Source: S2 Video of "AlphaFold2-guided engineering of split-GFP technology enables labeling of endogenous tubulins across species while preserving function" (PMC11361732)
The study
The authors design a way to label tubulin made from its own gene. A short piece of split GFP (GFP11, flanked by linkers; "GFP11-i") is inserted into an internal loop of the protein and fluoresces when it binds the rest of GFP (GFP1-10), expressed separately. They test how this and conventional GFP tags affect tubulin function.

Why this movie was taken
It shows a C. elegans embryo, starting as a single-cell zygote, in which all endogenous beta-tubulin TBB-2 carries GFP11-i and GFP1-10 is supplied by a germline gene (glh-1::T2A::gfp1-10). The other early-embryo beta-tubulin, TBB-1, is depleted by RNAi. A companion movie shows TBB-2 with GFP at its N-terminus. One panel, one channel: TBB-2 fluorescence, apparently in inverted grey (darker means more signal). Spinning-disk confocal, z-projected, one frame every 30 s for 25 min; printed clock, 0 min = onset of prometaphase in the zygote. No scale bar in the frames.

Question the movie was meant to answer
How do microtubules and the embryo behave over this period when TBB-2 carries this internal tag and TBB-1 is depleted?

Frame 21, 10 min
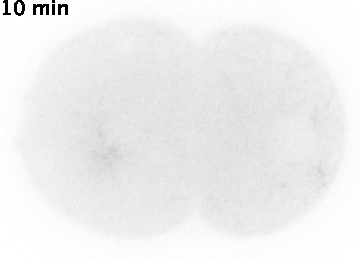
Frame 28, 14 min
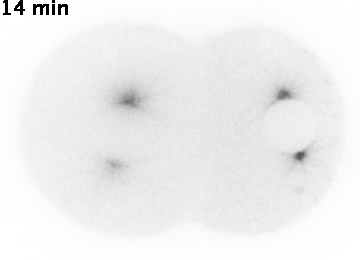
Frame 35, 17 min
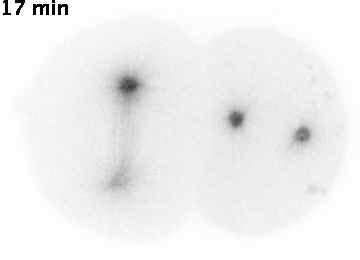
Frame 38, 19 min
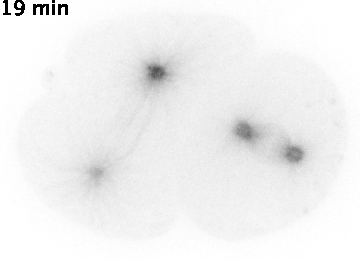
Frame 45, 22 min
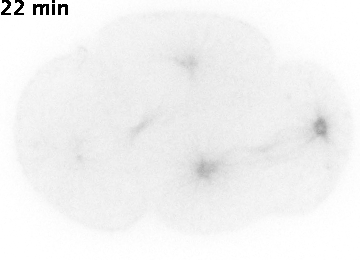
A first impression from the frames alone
Round fibre-free spots of GFP signal collect in the germline lineage cell and are not explained as microtubules. Seen: several small, rounded, weakly positive spots lie near P1's posterior cortex, clearest about frames 28-38, with no asters or fibres; AB shows few or none. The notes do not account for them. Inference: they could be P granules, which are known to segregate to P1. GFP1-10 comes from glh-1::T2A::gfp1-10, and GLH-1 is a P granule protein; if T2A skipping is incomplete, some GLH-1-GFP1-10 fusion could bring complemented TBB-2 into P granules. That would be either a reporter artefact that captures some tubulin or, less likely, real tubulin partitioning into germ granules. Alternatives are autofluorescent yolk or lysosome-like bodies, or drifting pericentriolar fragments.

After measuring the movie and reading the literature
Tubulin reporter shows spots in germline founder cell
In one worm embryo with a split-GFP tubulin tag, and more weakly in a second, small round non-microtubule spots lie at the rear of the cell that founds the germline, where P granules normally gather; why they carry GFP was not tested.

The key tests are missing. There is no P-granule marker, no usable donor-free or GFP11-free embryo and no blot, so what the spots are and why they carry GFP are inferences.

In C. elegans the germline cell P0 gives P1 and AB, then P1 gives P2 and EMS; P granules gather at the rear of each P cell. The movie was made to show microtubules, yet it contains a second pattern.

Small round fibre-free spots lie near the posterior edge of P1, clearest before and during its spindle assembly. In frames 27-36, 54 of 55 detections fall in posterior P1, one in anterior P1 and none in the larger AB cell. Four of 31 tracks last 4-6 minutes; 17 are single detections. The zygote already has a posterior excess at frames 1-4, and spots are later seen by eye on the P2 side, though their division between P2 and EMS was not counted.

A second embryo without tbb-1 RNAi shows 1-3 posterior P1 spots per frame in frames 14-18, so TBB-1 depletion is not needed, but its zygote shows no such bias. All 12 spots tested there stand out in green; 9 of 12 are within red background and 3 slightly exceed it. The GFP::TBB-2 embryo, lacking the split donor, has ambiguous detections of its own and is too abnormal to serve as a control.

P granules are the best identity (about 70%). Centrosome packets fit poorly because spots precede centrosome break-up in this embryo; yolk fits poorly because AB is empty, but autofluorescence is not excluded. For the cause, the donor is the endogenous locus of GLH-1, a P-granule protein, joined through T2A. A fraction that fails to separate could pull tagged tubulin into granules (about 45%). A 2024 note proposes such failure in the sister red strain without showing it. Against it, the donor's makers report diffuse fluorescence, and the adult germline here shows no obvious perinuclear granules by eye.

The source paper says T2A ensured definitive separation, and the passages, figures and files examined do not mention spots; Fig 4 and S8 Fig were not opened. My searches found no report of this pattern. It is most likely a reporter side-effect, a caution for users of this donor in early embryos. Deciding tests: PGL-1 co-imaging, a pie-1-driven GFP1-10 donor, the donor without GFP11, and a blot for uncleaved GLH-1.

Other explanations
(1) P granules concentrate TBB-2 itself, about 12%: same distribution; no donor-independent control and no supporting paper found. (2) Complemented or misfolded TBB-2/GFP1-10 aggregates held in or sorted with P granules, about 13%: not excluded. (3) Autofluorescent yolk, lysosome-like or sperm-derived bodies, about 12%: 0 detections in AB argue against yolk; 3 of 12 S9 spots slightly above the red null keep this open. (4) PCM packets from the posterior P0 centrosome, about 8%: known fragments (abstracts), asters do break up at frames 12-16; against it, posterior spots at frames 1-4 and no visible asters around late spots. (5) Noise or compression, about 1%: 54 against 0, although 17 of 31 tracks are single detections. Remainder (about 9%): some other P-lineage body. Focus varies between frames, so the apparent onset near frame 26 is not a birth time.

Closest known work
Nearest opened: PMC11584908, glh-1::T2A::wrmScarlet(1-10) causes transgenerational sterility at 25.5 C; it offers failed T2A separation as one hypothesis and suggests the GFP line could share it. Left as new: granule-like embryonic signal with the GFP donor, in 2 embryos; the leak itself remains unproven. PMC8049552 (passages): made the donor; diffuse signal from the full-length line, none from 1-10. PMC6553534 (passages): pie-1-driven GFP1-10, a useful non-GLH-1 donor; no such spots in passages read. PMC4296509 (passages): P granules in the posterior zygote and P1 with GFP::PGL-1; matches the distribution, no tubulin. Abstracts only: PMC6684319 and PMC5829501, PCM disassembly; PMC10520729, 2A separation about 70-99% efficient in fission yeast.

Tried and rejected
S1 as donor-free control: synthetic spots of the measured size and contrast were recovered in 26-40 of 40, so sensitivity is adequate, but S1 itself gives 4, 2, 3, 3 right-third detections in frames 1-4 and 12, 10, 8, 6, 6, 2 left-third detections in frames 20, 24, 26, 28, 30, 32, near fibres and abnormal nuclei; it fails cytokinesis and its polarity is uncertain. If those are the same bodies, the GLH-1 route would be wrong; this was not resolved. S6 perinuclear puncta: viewed in time averages only, not measured. Main frames 6-25 and S9 frames 7-12: rejected because short microtubules trigger the detector. P2 against EMS partition: no number, late detections contaminated by midzone and centrosome fibres.

